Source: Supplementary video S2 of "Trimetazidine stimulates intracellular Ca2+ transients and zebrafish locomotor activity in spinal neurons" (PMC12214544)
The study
The authors give the metabolic drug trimetazidine (TMZ) to zebrafish larvae, measure swimming, and image calcium in neurons of living larvae.

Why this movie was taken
To record the whole brain at low magnification (4X). The larva is 4 days old, Tg(neurod1:GCaMP6f), mounted in agarose. The neurod1 promoter drives the calcium indicator GCaMP6f in neurons; it is brighter when calcium rises. Fluorescence is shown in false colour, apparently from dark blue (low) through purple and red to yellow-white (high). Top panel: Pre-TMZ. Bottom panel: Post-TMZ, 100 µM, recorded after a 1 min wait. The clock runs from 00:00 to 10:02, apparently min:s, in both panels. Methods state 150 ms intervals and 2412 frames (about 6 min), which does not match the clock. Playback is sped up. No scale bar.

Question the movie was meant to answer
Does neuronal calcium activity across the brain differ between the recordings before and after TMZ, or not?

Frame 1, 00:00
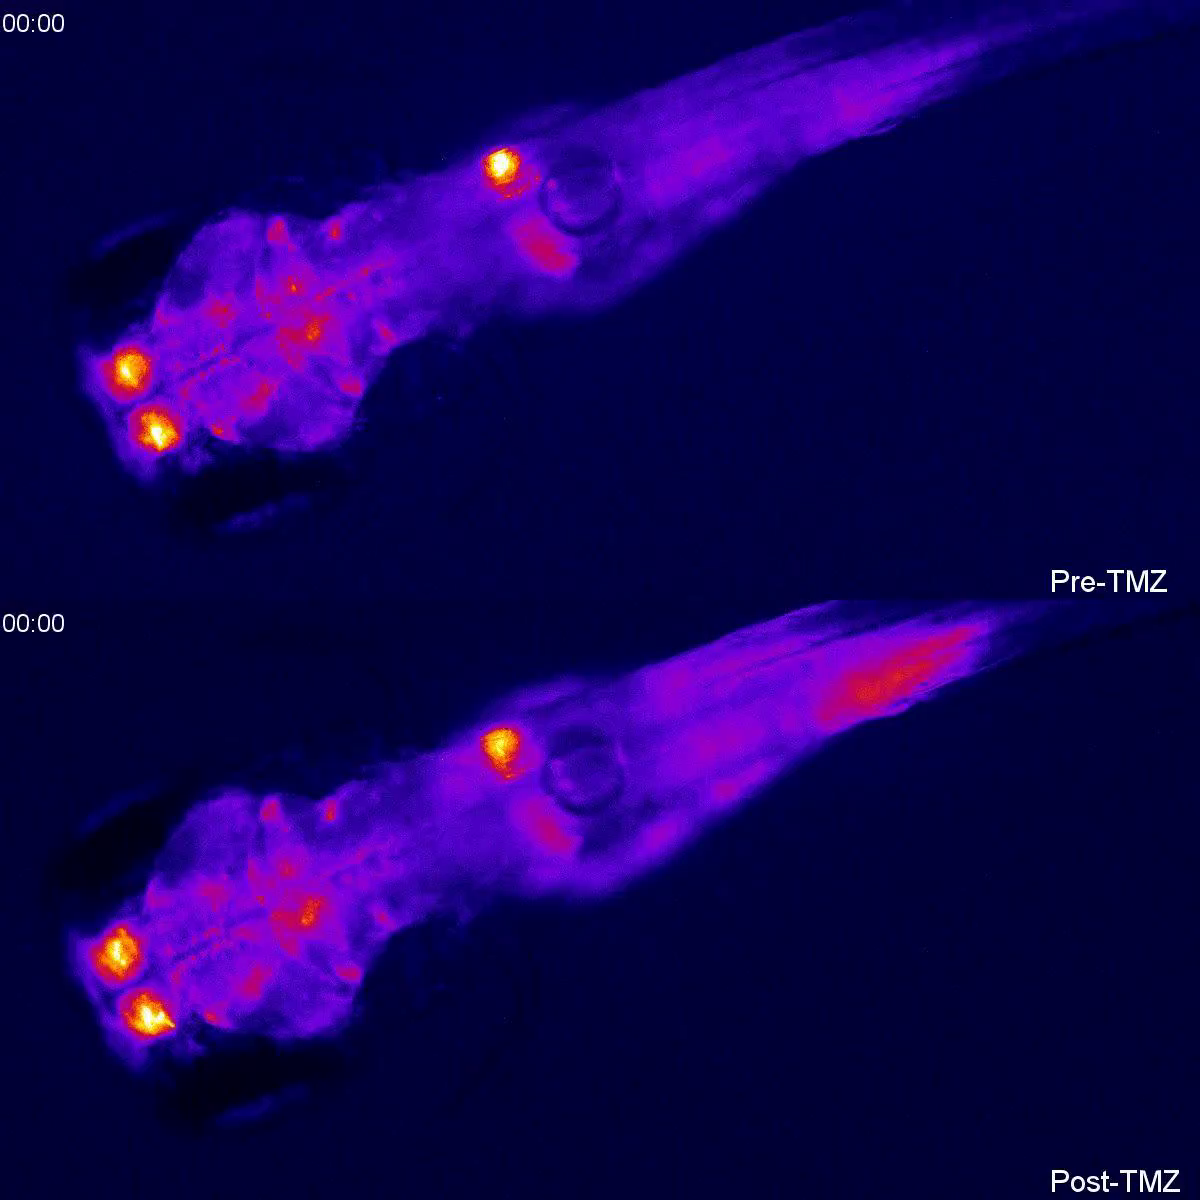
The brain of this 4-day-old larva carries GCaMP6f in neurod1-lineage neurons, where firing opens calcium channels and brightens the indicator before pumps clear the calcium again. At this magnification each region reports the summed activity of many cells, so synchronous population events should show best. Forebrain, paired tectal lobes and hindbrain are all labelled between dark, pigmented eyes. The two brightest head spots, at the snout, are probably the olfactory organs, and small lateral spots may be cranial sensory ganglia. In the trunk, the intense spot on the larva's right beside the round swim bladder fits the principal pancreatic islet, since neurod1 also marks endocrine cells; the weaker patch opposite is probably gut.

TMZ is known to inhibit mitochondrial fatty-acid oxidation, and the experiment asks whether it alters neuronal calcium, whose clearance costs ATP.

At 00:00 both recordings show a similar brain pattern: moderate signal, slightly stronger near the midline, with no brain-wide flare. One frame cannot separate calcium from indicator expression or tissue thickness, so these are starting levels, not activity. The posterior trunk is brighter post-TMZ, but whether this comes from neurons, gut or muscle, or from a change in posture or focus, is unclear; it is not evidence of a brain effect.

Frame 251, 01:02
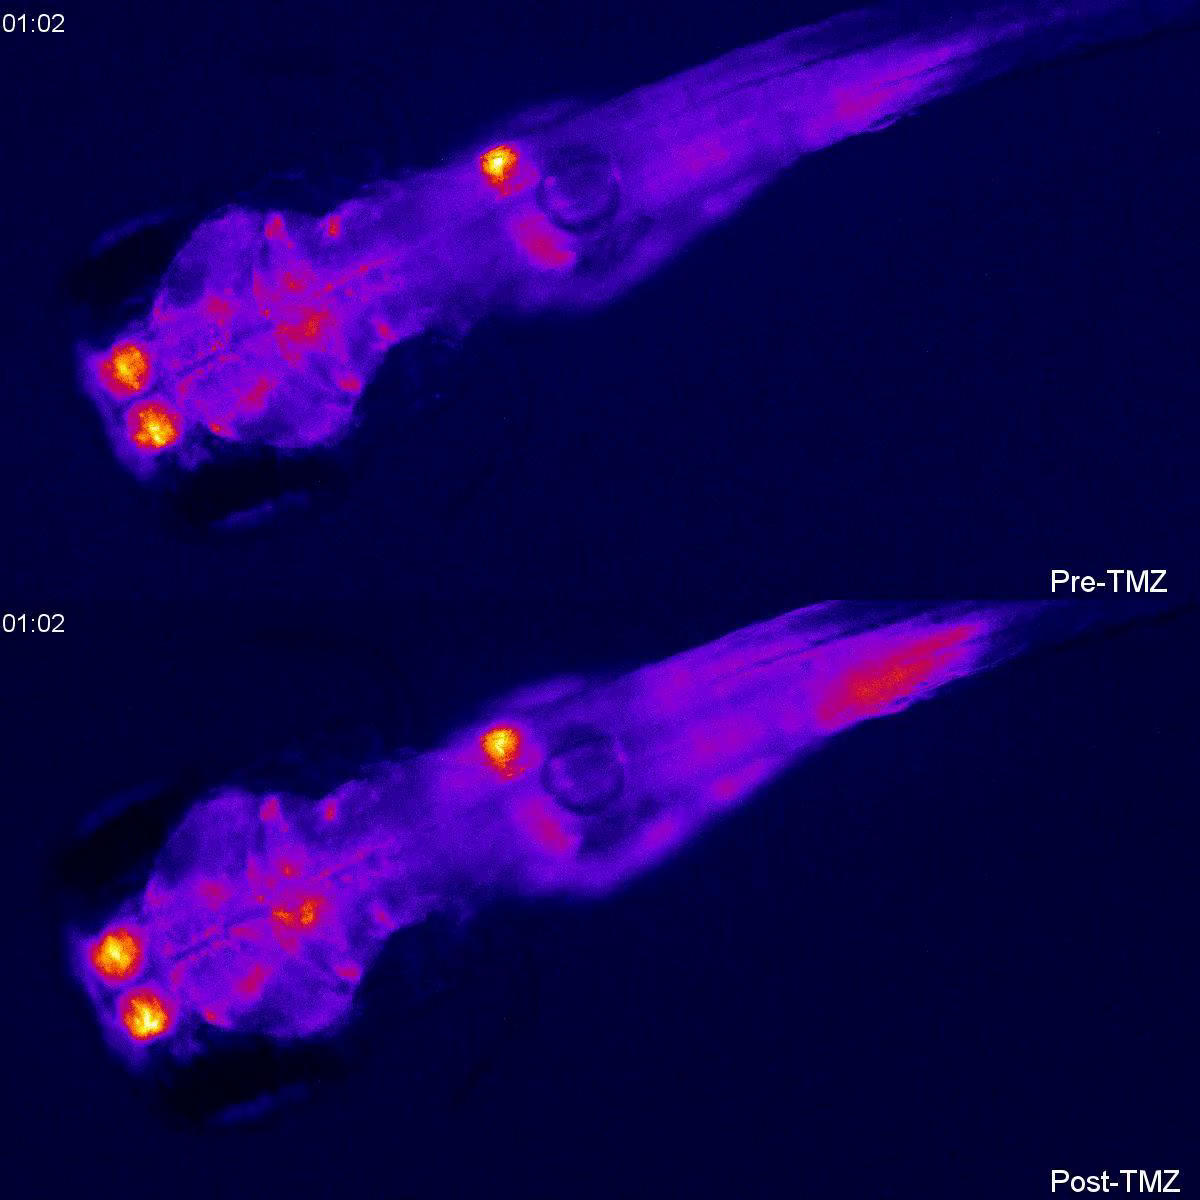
Pre-TMZ, neurons of the right caudal hindbrain fire in small, one-sided bouts during this first minute, while neither recording shows a synchronous brain-wide event. GCaMP6f there rises by roughly 10 to 17% several times, clearest near 00:09, 00:35, 00:41 and 00:57. The front lateral spot on the same side, probably a cranial sensory ganglion, rises with it; the left side barely changes, and the body does not move. This is probably one half of a paired brainstem or sensory pathway active below the threshold for a swim. Post-TMZ, the only comparable change is a faint two-sided rise of about 5% near 00:56.

Pre-TMZ, the presumed olfactory organs, islet and central hindbrain spots end slightly dimmer. Because unrelated tissues fade together as the larva drifts slightly, bleaching or a small focus change is likelier than a shared drop in calcium. Post-TMZ, the hindbrain sharpens over this minute, so focus is shifting there too.

The bright posterior trunk patch post-TMZ stays steady all minute. That argues against muscle twitches or neuronal bursts and favours a lasting source, such as gut fluorescence or posture. The same region pre-TMZ is dimmer but slowly brightening as the larva drifts, which also points to posture or focus.

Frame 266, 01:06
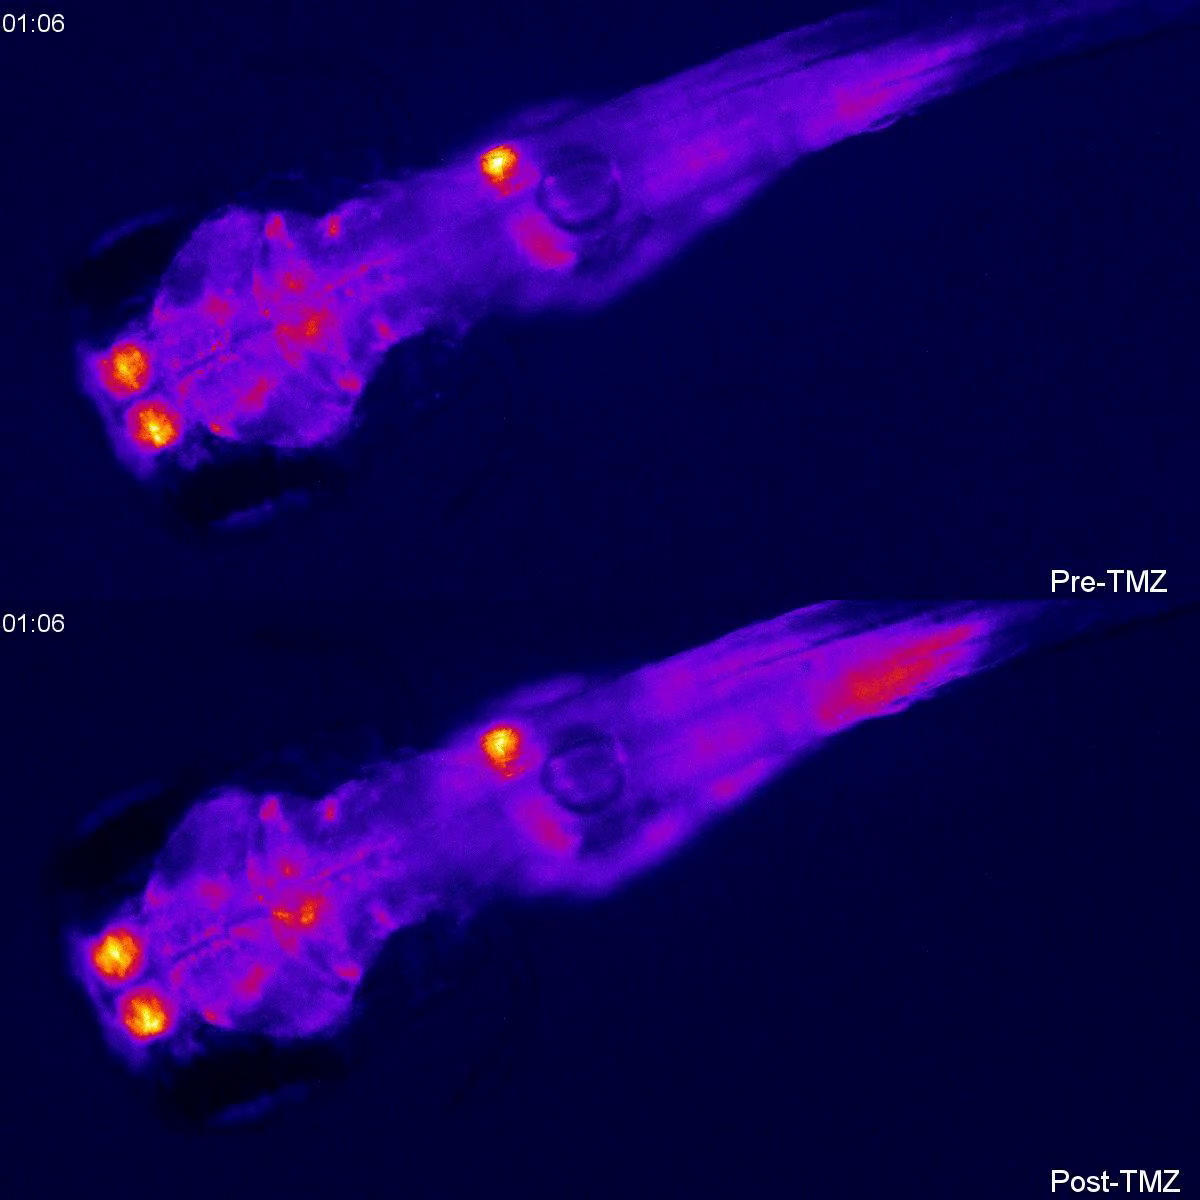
Neurons across the brain hold a steady summed calcium level through these four seconds in both recordings. Forebrain, tectal lobes and the hindbrain midline keep their pattern, with only pixel-scale flicker and no rise that builds, spreads or decays. In other zebrafish work, seizure-like discharges raise calcium over much of the brain for seconds at a time. An event of that size and length would probably show here, so neither recording contains one in this window. Quick firing in small groups of neurons could still be hidden by pooling, and the steady signal does not show that the neurons are silent.

The presumed olfactory organs and islet also stay constant, so the slight pre-TMZ fading noted earlier is not progressing visibly on this timescale.

The bright posterior trunk patch post-TMZ neither pulses nor travels along the body. That gives no sign of a passing gut contraction or a muscle twitch, and still fits a lasting source such as gut fluorescence or posture. Nothing new here separates the brain after TMZ from the brain before it.

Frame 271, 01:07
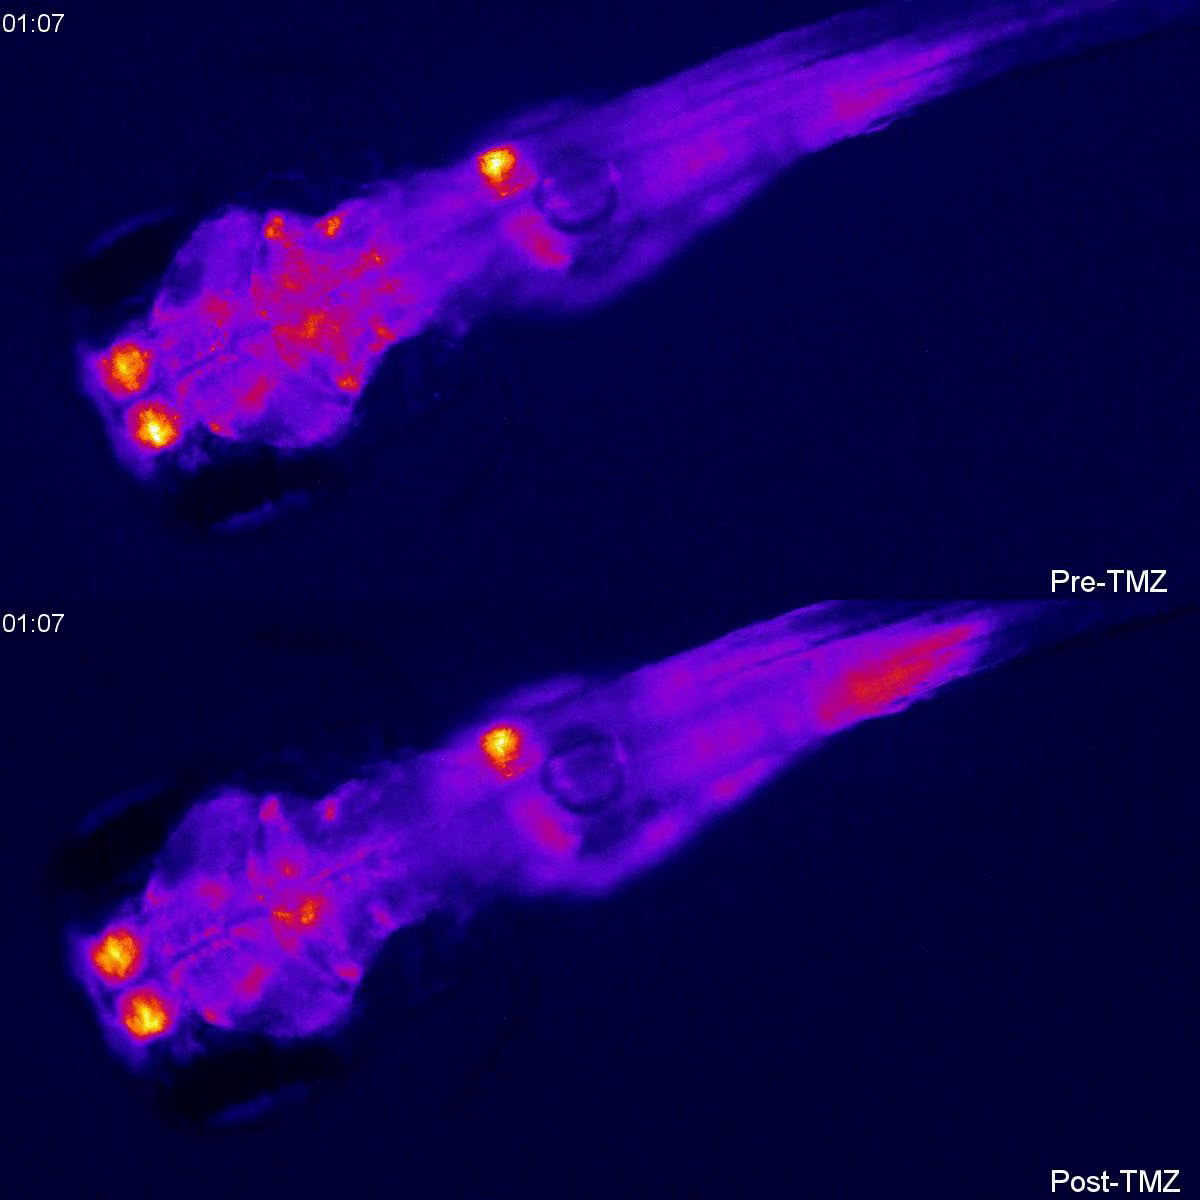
Pre-TMZ, neurons across the hindbrain raise their calcium together within about a second, the first clear two-sided population event in either recording. GCaMP6f brightens by about 30 to 50% on both sides of the hindbrain midline and equally strongly where the hindbrain meets the spinal cord, then more weakly along the rostral cord. Both pairs of small lateral spots, probably cranial sensory ganglia, rise by about a third. The tectal lobes and forebrain gain only about 10%. The presumed olfactory organs and islet stay nearly constant, which argues against a change in illumination or focus.

The hindbrain houses reticulospinal neurons that drive swimming, so this is probably a motor burst, such as an attempted swim or struggle in the agarose. The swim bladder region jolts well beyond its usual jitter while the head stays fixed, which supports real movement. Ganglion activity could be the trigger, or feedback from the movement; both appear together here, so their order is unresolved.

Post-TMZ, the brain remains at its steady level. The recordings are separate, so one unmatched spontaneous event does not yet show suppression by the drug.

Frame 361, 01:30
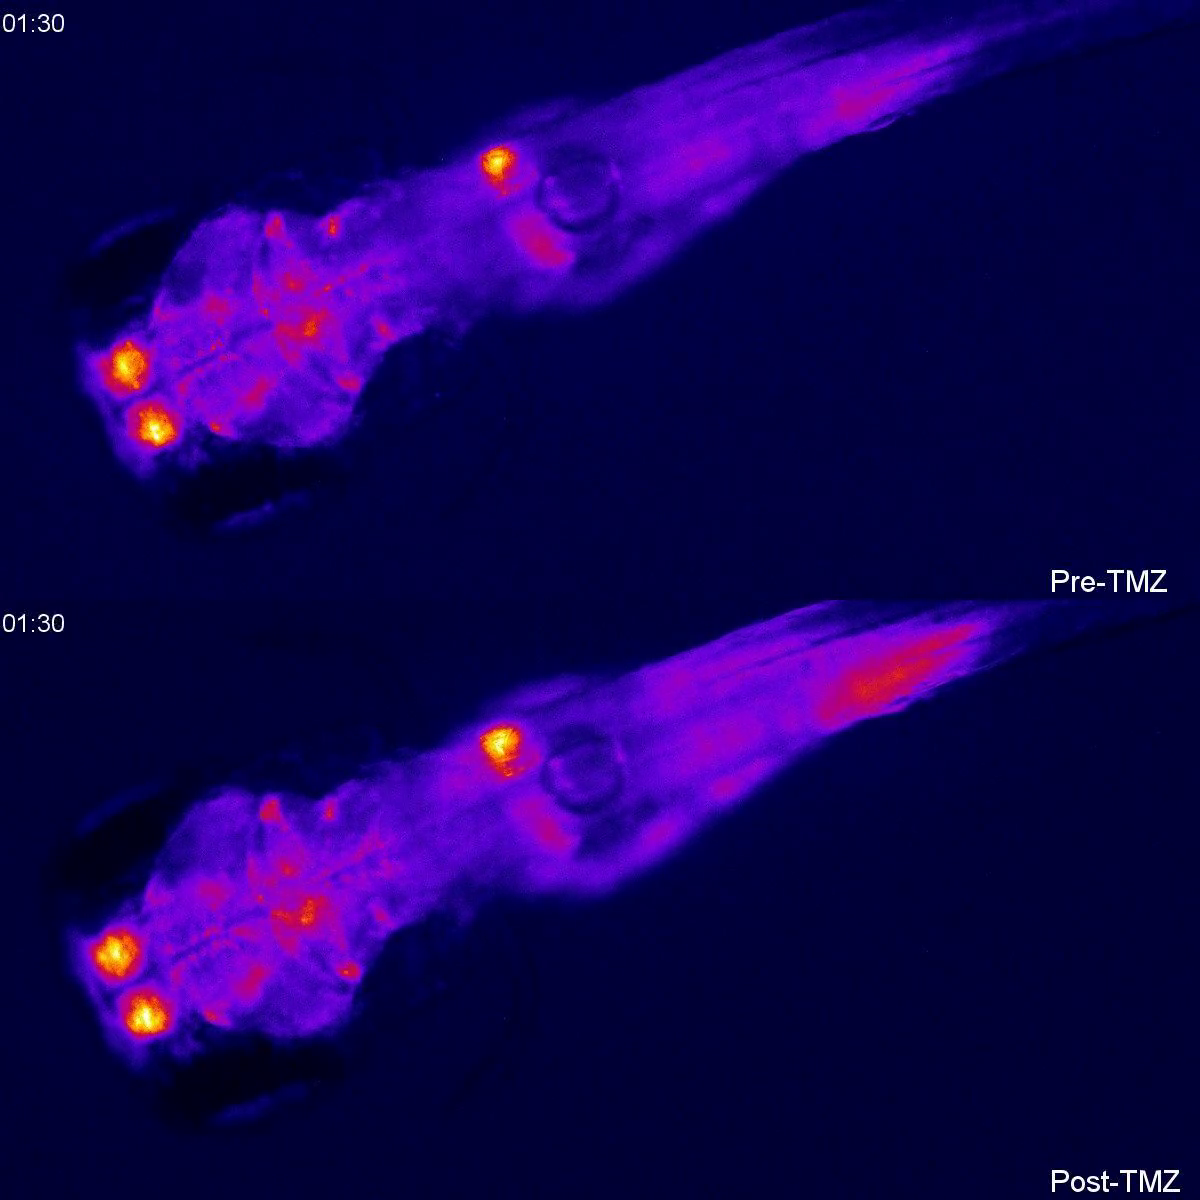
Post-TMZ, the hindbrain neurons now fire together for the first time. GCaMP6f starts to rise at 01:29 and by 01:30 is about 10 to 20% up on both sides of the hindbrain and about 30% where it meets the spinal cord. The front lateral spots, probably cranial sensory ganglia, gain 17 to 20%. The burst is weaker than the pre-TMZ one at 01:07, the rear lateral spots barely join, and the swim bladder hardly moves. It is therefore probably a weaker motor command, and the drug has not abolished recruitment of this network.

Pre-TMZ, the hindbrain neurons end their own burst and clear the calcium it let in. Most of the extra signal is gone within about four seconds, as pumps and exchangers in the plasma membrane and ER probably remove calcium once firing stops. The rear lateral spots recover more slowly, still about 15% up ten seconds later. That outlasts GCaMP6f's own decay after brief firing, so those cells may have kept firing or taken in a larger load. In larvae given a convulsant, seizures start in the forebrain and sweep backward through every region [PMC6424556]; this event was centred in the hindbrain, which fits a motor or startle-like episode better.

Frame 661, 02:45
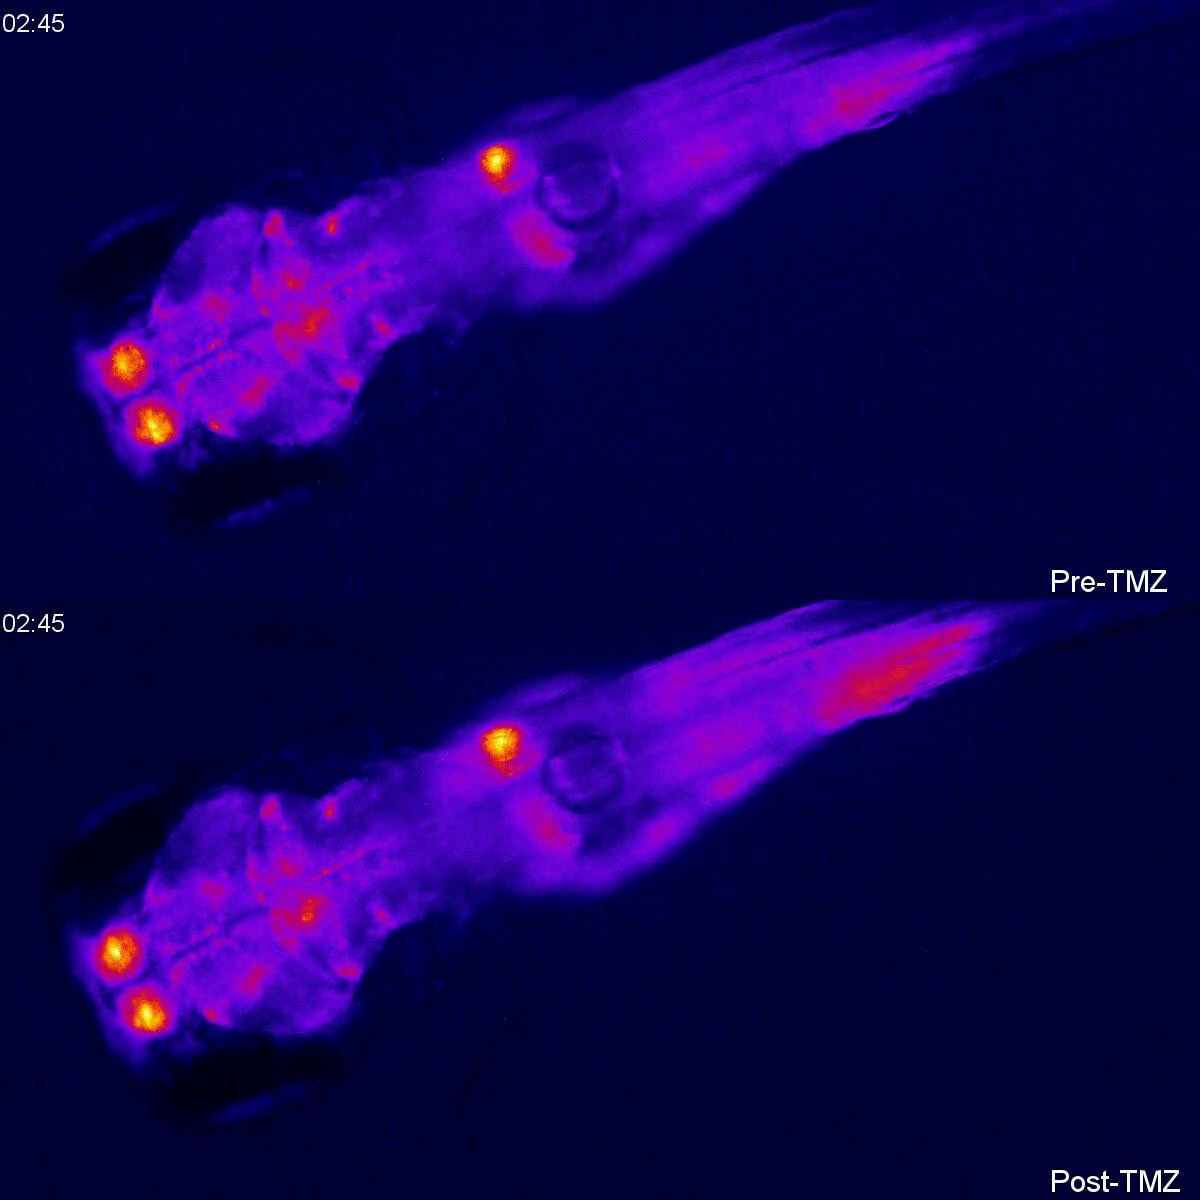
Post-TMZ, the hindbrain neurons hold their burst for three to four seconds, then stop and clear its calcium. GCaMP6f on both sides of the hindbrain and in the front lateral spots stays about 10 to 20% up until 01:32, drops by more than half within the next second or so, and is near rest by about 01:42. The rear lateral spots rise by only a few per cent. A sustained, modest plateau of this kind suggests repeated weak firing rather than the single sharp volley seen pre-TMZ at 01:07. A second, smaller burst follows at 02:21: the hindbrain and cord junction gain about 10 to 15% on both sides, with the front spots up 5 to 7%, and recover within about ten seconds. The swim bladder shifts only slightly.

Pre-TMZ, the hindbrain shows no second large burst; small rises of a few per cent come and go, mostly on the right, with one mainly on the left at 02:11.

The presumed olfactory organs dim in both recordings, and the post-TMZ central hindbrain patch falls by about 7% and stays lower. Bleaching or focus drift explains such slow fading more simply than the drug. Two post-TMZ bursts against one pre-TMZ give no sign that recruitment has stopped.

